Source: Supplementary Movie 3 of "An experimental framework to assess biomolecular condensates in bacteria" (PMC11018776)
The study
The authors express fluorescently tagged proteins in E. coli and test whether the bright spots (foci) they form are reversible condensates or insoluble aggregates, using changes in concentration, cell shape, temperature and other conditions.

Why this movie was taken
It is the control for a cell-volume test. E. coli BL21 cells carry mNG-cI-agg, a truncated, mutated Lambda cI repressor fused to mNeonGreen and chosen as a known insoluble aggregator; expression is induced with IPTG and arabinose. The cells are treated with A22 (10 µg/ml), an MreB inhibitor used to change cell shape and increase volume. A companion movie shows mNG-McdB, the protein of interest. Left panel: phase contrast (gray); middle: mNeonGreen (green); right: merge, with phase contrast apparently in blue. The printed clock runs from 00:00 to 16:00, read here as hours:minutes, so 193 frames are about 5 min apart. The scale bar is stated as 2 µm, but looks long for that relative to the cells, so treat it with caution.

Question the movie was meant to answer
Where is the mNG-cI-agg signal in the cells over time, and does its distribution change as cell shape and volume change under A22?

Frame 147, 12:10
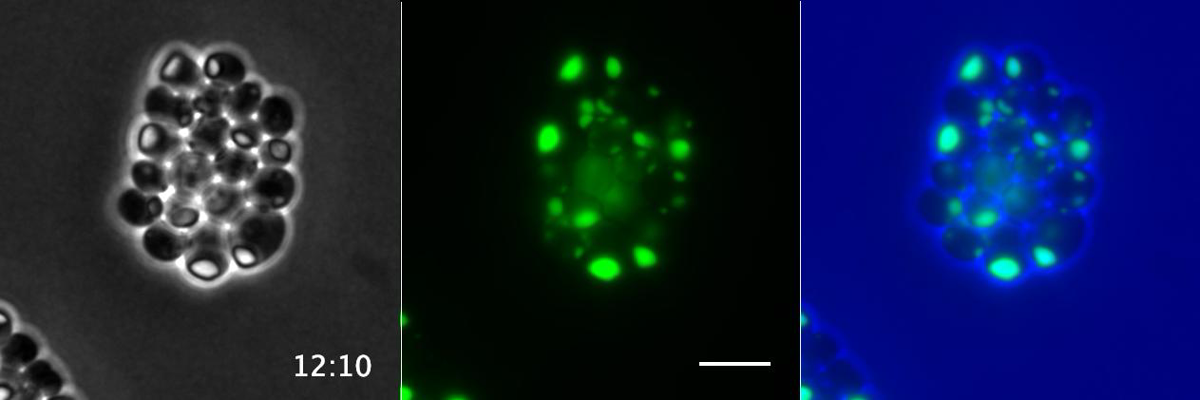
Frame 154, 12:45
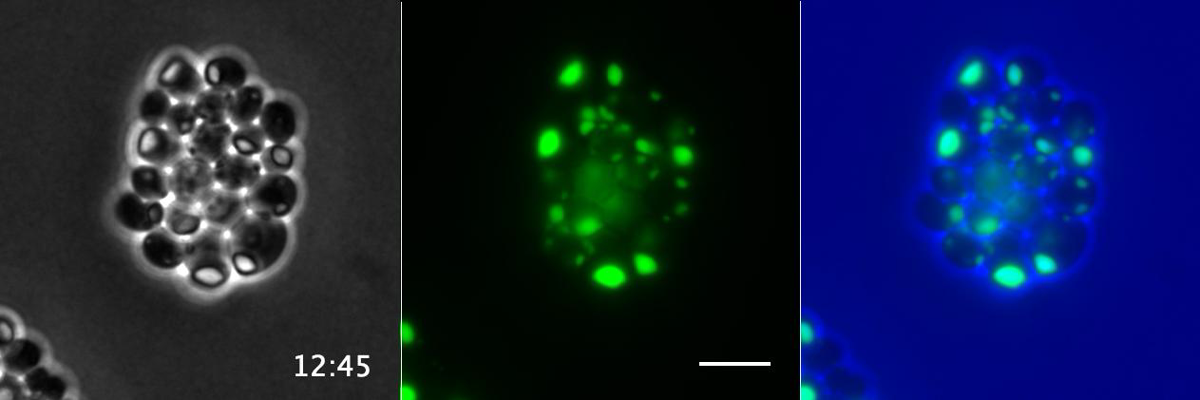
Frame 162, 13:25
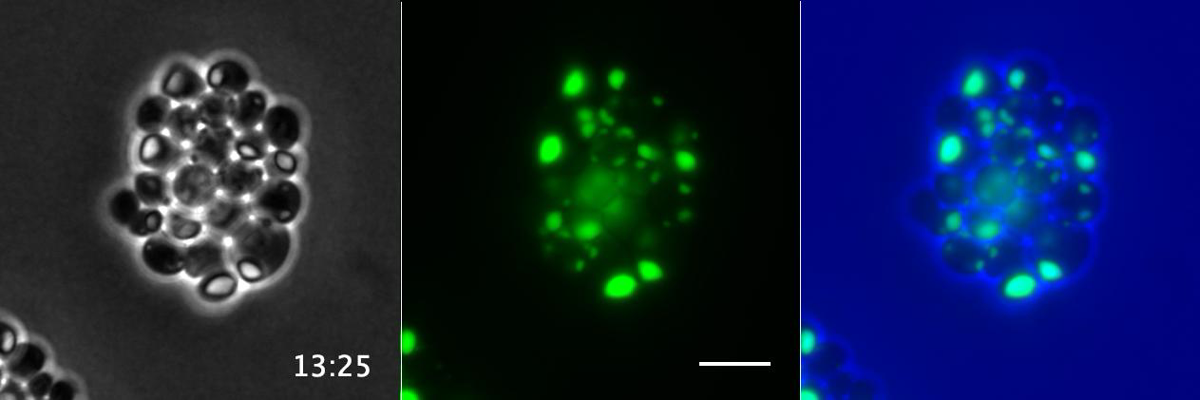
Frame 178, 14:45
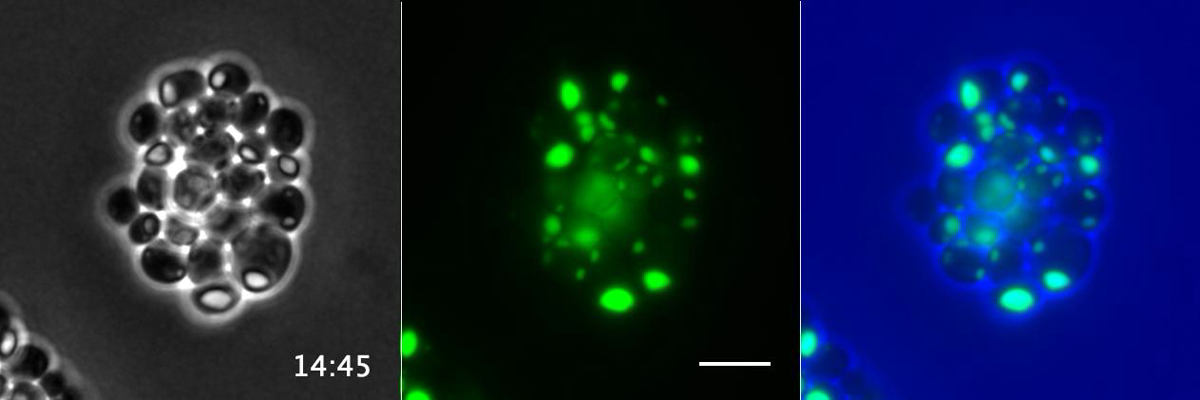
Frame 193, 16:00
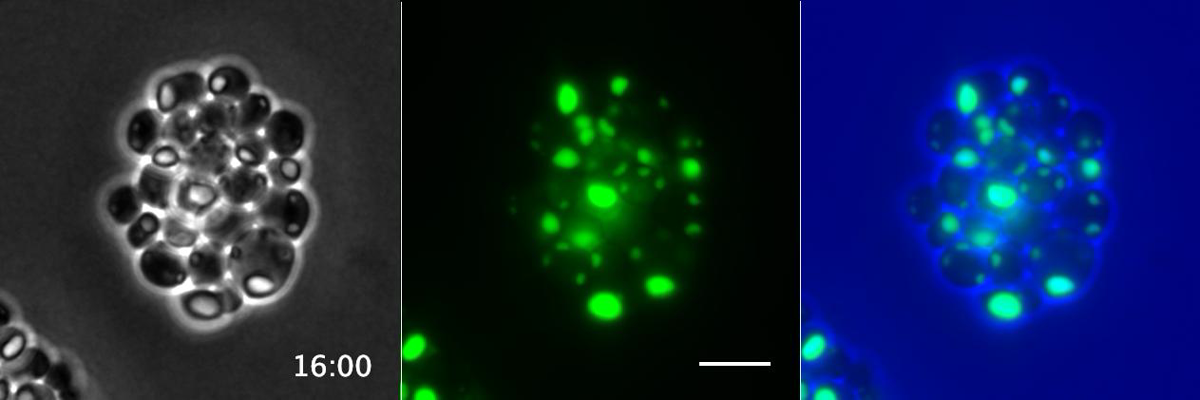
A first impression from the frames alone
A cell body vanishes within one 5-minute frame interval and its inclusion survives as a compact object. Seen: the dark body beside a large mNG-cI-agg inclusion disappears between 14:40 and 14:45 and leaves a bright gap. The inclusion turns, moves inward and stays compact, and neighbouring cells shift at once. Known: MreB inhibition weakens the envelope, and lysis would remove cytoplasmic confinement and dilute soluble protein almost completely. Inference: if this is lysis, it is a far stronger dilution test than A22 swelling, and it ends new synthesis, the main confounder elsewhere in the movie. Sudden tipping of the cell under growth pressure is the main alternative.

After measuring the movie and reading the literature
A cell collapses; its protein clump remains
In one cell of one movie, a drug-treated bacterium goes pale and collapses within about ten minutes, probably because it burst, while its large clump of aggregated protein stays compact and afterwards loses part of its signal.

Lysis cannot be proved from this file, which has no membrane dye, soluble second colour or z-stack. What is seen is one cell carrying an inclusion whose body disappears.

The event is real. The change between frames 177 and 178 is the largest local change of 192 frame pairs in both channels, while the lower half of the colony is still and no frame is duplicated.

It takes two intervals rather than one. The dark body first pales at 176-177 while the inclusion moves 0.3 px and a control cell is steady. It then disappears, the inclusion moves 8 px inward and turns, a gap opens, and neighbours close in. What remains is the inclusion with a dark rim, smaller than a cell seen end-on should be. This favours rupture over tipping, about 70% to 22%. Paling alone is weak evidence: it ranks third of 93 pairs in a search through the movie, and tipping with the inclusion as pivot could produce it. Sudden rearrangements certainly occur here.

One isolated, non-fluorescent cell abruptly loses its halo at frames 34-35, widens, and collapses to a faint stationary shadow at 39-40. It looks like lysis, though focus may contribute. Such a shadow would be invisible inside the bright colony halo.

The inclusion stays compact. Its fitted signal is 155.7k before, 149.7k at the event and 91.5k at the end, the only one of eight usable fits to fall by more than 5%. Because re-clipping tests show errors up to about 12%, the small change at the event is not significant but the later fall is. Most of that fall is a step at 180-182, while the inclusion is still turning and a neighbour rearranges, so orientation or focus is at least as likely as bleaching or protein loss. Survival is therefore shown; long-term constancy is not.

The cause is untested: A22, overexpression, crowding or ageing of the preparation would all fit. The matching test on McdB is missing, as no cell loss was seen in Movie 2.

The source paper prints this colony in Fig. S1c, and Fig. S1e-f shows by laser lysis that cI-agg foci persist while McdB disperses. Fig. 4 does not cover A22. Inclusion bodies remaining in lysed E. coli are known. What is left as new is a single, probable, spontaneous case. Its main use is a caution: the late frames of this control probably include at least one dead cell, whose aggregate says nothing about swelling.

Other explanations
1. The cell tips upright under growth pressure (about 22%). For: sudden rearrangements occur at 156->157, 161->162 and 181->182; a body lifting first while the inclusion acts as pivot could also give paling before movement; the inclusion keeps turning. Against: an upright cell should show its full width, but the outline is the inclusion plus its rim in the frames viewed to 193.
2. The inclusion-bearing part is pinched off (about 5%). The bottom cell separates from a dark body that remains visible; here no partner remains.
3. Splice, stage jump or global refocus (under 2%). Against: unique frames, still lower half, steady control cell.

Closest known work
Nearest: PMC11018776 (opened), cI-agg foci surviving laser lysis. Same: aggregate outlasts cytoplasm. Left as new: one spontaneous, probable lysis under A22, followed for 75 min.
PMC5501905 (opened): inclusion bodies remain in empty envelopes after phage protein E lysis. Different: engineered lysis, bulk and electron microscopy.
PMC2944166 (opened): GFP and G-CSF inclusion bodies recovered after cell disruption; strong sonication makes GFP ones disintegrate. Different: in vitro.
PMC12528386 (opened at lysis passages): rcsF-deleted cells die in A22 before severe deformation. No inclusions.
PMC8372035 (opened): single-cell beta-lactam lysis, including mreB-titratable cells. No aggregate.
PMC8413048, PMC8102728 (not opened; abstracts): A22 as an antibacterial; MreB loss gives round cells and death.

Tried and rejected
Splice, stage jump and global focus change. Area above a fixed threshold as proof of shrinkage: rejected because saturation mixes dimming with size; replaced by a fit ignoring saturated pixels, then validated by re-clipping unsaturated inclusions. Paling before movement as a proof of lysis: weakened, since it ranks third of 93 pairs. Gradual bleaching as the main cause of dimming: weakened by the step at 180->182. Dark-pixel count in a fixed box and green signal in a fixed wedge: uninformative because neighbours and the inclusion move in. Lysis in Movie 2: top jumps showed no lost cell.

